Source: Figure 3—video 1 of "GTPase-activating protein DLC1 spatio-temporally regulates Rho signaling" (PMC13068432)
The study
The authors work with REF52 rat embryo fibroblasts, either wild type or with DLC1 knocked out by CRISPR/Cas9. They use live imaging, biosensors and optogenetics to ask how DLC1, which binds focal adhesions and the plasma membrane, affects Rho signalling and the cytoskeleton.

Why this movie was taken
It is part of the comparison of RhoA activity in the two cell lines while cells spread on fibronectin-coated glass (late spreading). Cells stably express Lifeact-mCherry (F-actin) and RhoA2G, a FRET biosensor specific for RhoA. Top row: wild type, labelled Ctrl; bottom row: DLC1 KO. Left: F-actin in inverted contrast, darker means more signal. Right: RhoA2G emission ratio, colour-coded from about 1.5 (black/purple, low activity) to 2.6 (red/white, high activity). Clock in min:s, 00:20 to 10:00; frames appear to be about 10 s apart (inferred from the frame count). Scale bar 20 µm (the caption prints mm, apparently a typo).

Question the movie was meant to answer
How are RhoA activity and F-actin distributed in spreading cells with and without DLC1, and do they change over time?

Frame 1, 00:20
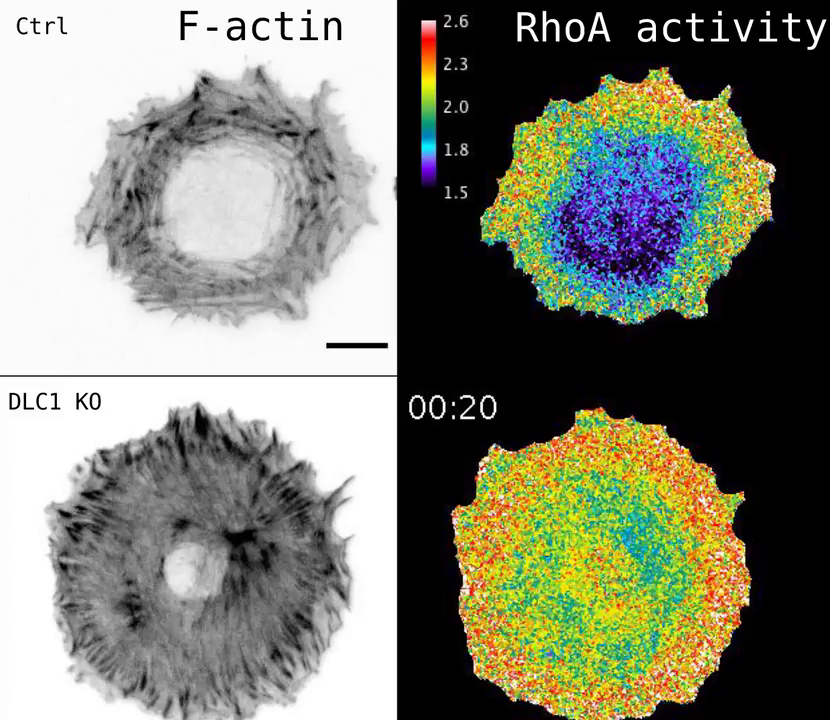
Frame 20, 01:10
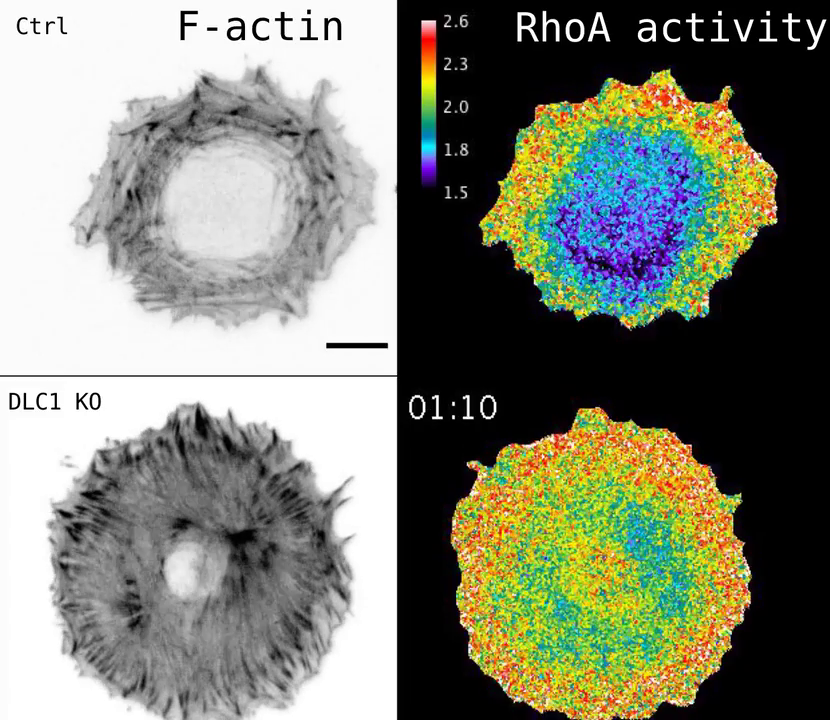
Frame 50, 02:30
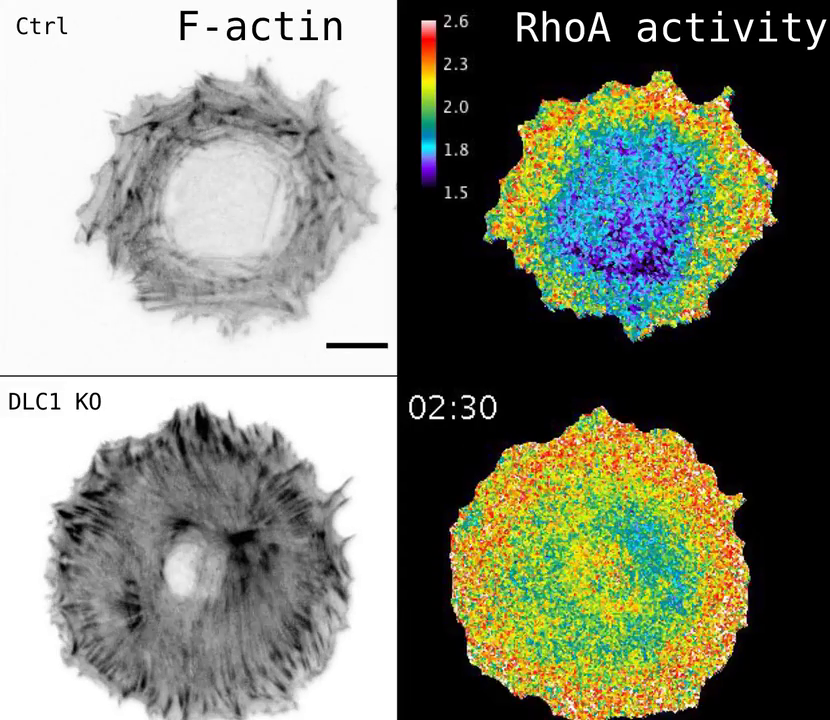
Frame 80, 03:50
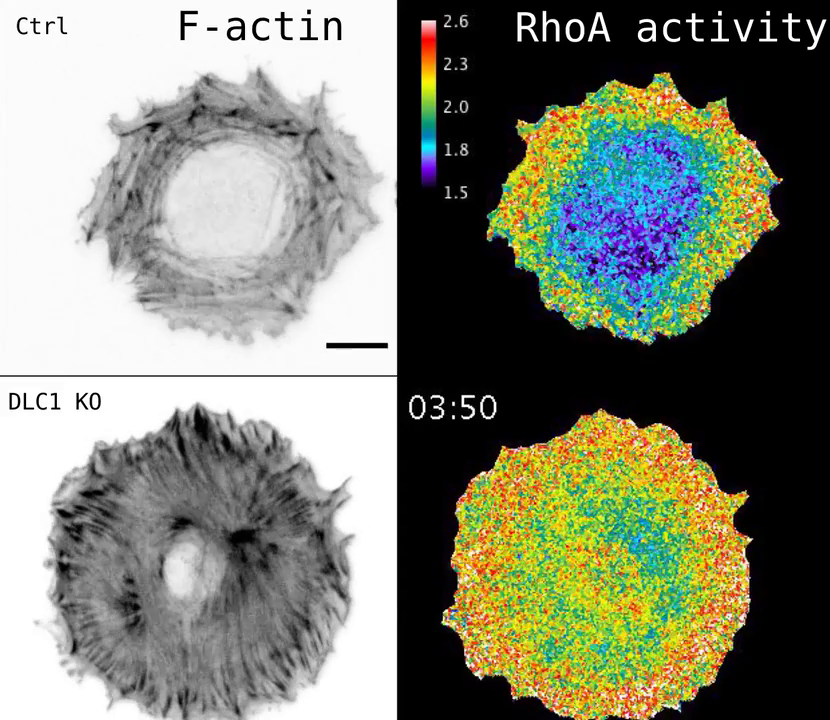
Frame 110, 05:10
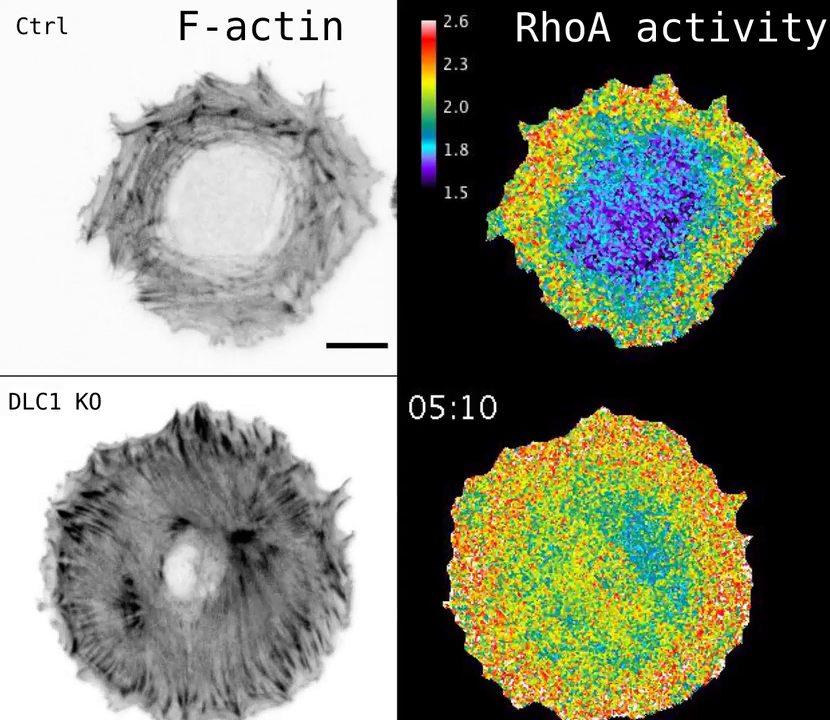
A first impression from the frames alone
The RhoA minimum starts on the side where the lobe later forms, then moves to the opposite side. From 00:20 to about 02:50 the lowest ratios form a crescent on the side of the centre facing the lower margin. The new lobe starts on that margin at about 01:30. The minimum spreads along another side by about 04:00, and from 06:40 it lies along the side away from the lobe, toward the opposite and neighbour-facing borders. An off-centre RhoA minimum might mark the future protrusion site and then be replaced as the lobe's base becomes tensioned. The notes describe a corridor and a later crescent, but not this reversal of the central minimum.

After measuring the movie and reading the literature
Low-RhoA patch changes sides as lobe grows
In one of one control cells filmed with this sensor, the patch of lowest RhoA signal in the cell's middle starts on the side where a bulge grows and ends on another side ten minutes later, mainly because the first side brightens most; whether it guides the bulge is untested.

What could not be tested comes first. The movie has one control cell with one lobe; the raw channels, other control cells and the time before the lobe are not available. So the cause and any guiding role of the pattern stay open.

The observation is real in 1 of 1 control cell. I converted colours back to ratios and followed the lowest 12% of the central zone. It lies 38 px below the zone centre in the first 100 s, and 27 px above and 34 px right of it in the last 100 s. Noise on a static map does not do this, and other thresholds and masks give the same path, with shorter travel for a broader threshold. The first reader dated the reversal somewhat early: the fitted low side points down until about 380 s, and its late direction is weak and setting-dependent.

"Moves" is only partly right. All inner sectors rise, the lower ones most (+0.26 at the bottom, +0.06 to +0.13 from right to top). There is also some true shift: the outer upper-right border falls, and the low zone's centroid moves 19 px at half contrast or 33 px at a fixed threshold.

The link to the lobe is weak. Both point down at first, but when one angular profile is rotated against the other the real alignment is only second best of 12. Increments of the two signals correlate at 0.11, and the minimum is already present in the first images. After the minimum moved, its relation to further edge advance ranks 4 of 12. The knockout cell does not decide: its correlation is +0.14 or -0.46 depending on the mask, so I withdraw it as counter-evidence. Lifeact under the lobe's base falls, which does not favour added tension, although bleaching is uncorrected.

An optical or thickness contribution remains possible. The knockout's low side resembles the late control side, the sensor is unevenly distributed, and no shading or registration correction is described in the methods read. A fixed pattern cannot explain the lower minimum fading.

The source paper partly contains this: Fig. 3A shows the early crescent, and its kymograph shows the centre brightening along one line, without comment. The change of side is not plotted. The nearest paper opened, PMC4766498, describes RhoA gradients and stimulated protrusions in the same cell line. What is left is a single-cell change of side that needs many cells and raw channels.

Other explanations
1. Optical or thickness contribution (about 28%). FOR: the KO low side lies at 3-48 deg throughout, close to the late control side; subtracting the KO gradient leaves a control gradient near 269 deg early and 227 deg late, shrinking 0.20 to 0.07 per 100 px. Fig. 3A shows sensor brightness uneven and highest near the centre. The methods read mention no shading, registration or bleaching correction. AGAINST: a fixed pattern cannot produce or fade the lower minimum; the KO lacks that time course; the early crescent lies below, not on, the brightest spot. The two cells may be from different fields, so subtraction is only a plausibility check.

2. Early RhoA minimum marks the future protrusion, then is replaced by tension (about 10%). FOR: the shared direction; in the KO, early ratio against edge advance gives r = -0.46 in 10 unclipped sectors. AGAINST: control alignment ranks 2 of 12, no measurable lead, increments uncorrelated. The KO does not decide: an earlier measurement with a tighter mask gave r = +0.14, and the KO advances most at both 180 deg (9.1 px) and 30 deg (8.9 px), one opposite and one on its low side. My first report used the KO as counter-evidence; that is withdrawn.

3. Focus, drift or display artefact (about 2%). Control F-actin sharpness is 0.085-0.088, actin-hollow centre shifts ~4 px over the movie, Perfect Focus used. This does not exclude an axial offset in the FRET channels. Floor clipping (6.8% of pixels in frame 1, about 2-3% later) understates the early minimum.

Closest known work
PMC4766498 (passages opened), nearest: REF52 cells, FRET RhoA with F-actin; broad RhoA gradient from the edge at steady state; PDGF protrusion with RhoA inhibition throughout the cell, Y-27632 protrusion with RhoA staying on. What is left as new: a spontaneous change of side of the central minimum in one cell, which the passages read do not follow.
PMC8942371 (passages opened): RhoA-GTP and edge motion in windows from edge to centre, HT1080, many time series. Differs: no relocating central minimum in passages read.
PMC8418531 (passages opened): false ratio gradients near thin edges from noise and background; a method caution.
PMC2603592 (not opened, search summary): RhoA FRET in migratory and stationary cells by subcellular region.
PMC5662599 (not opened, abstract): high RhoA at the cell rear and asymmetric DLC1 in neural crest.

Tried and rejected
Pixel noise as the cause: rejected by bootstrap, static-map null and setting changes. Focus or drift: unlikely from F-actin sharpness and hollow position. Level correlation 0.91 with the lobe: rejected as trend on trend. Alignment test by rotation: rank 2 of 12, not special. KO as counter-evidence (r = +0.14): withdrawn after a looser mask gave -0.46. Common optical gradient from KO: does not explain the early minimum, may contribute late. Registering the Fig. 3A localization panel to the movie could not be done; no figure file is available to scripts. First segmentation failed and was rerun.

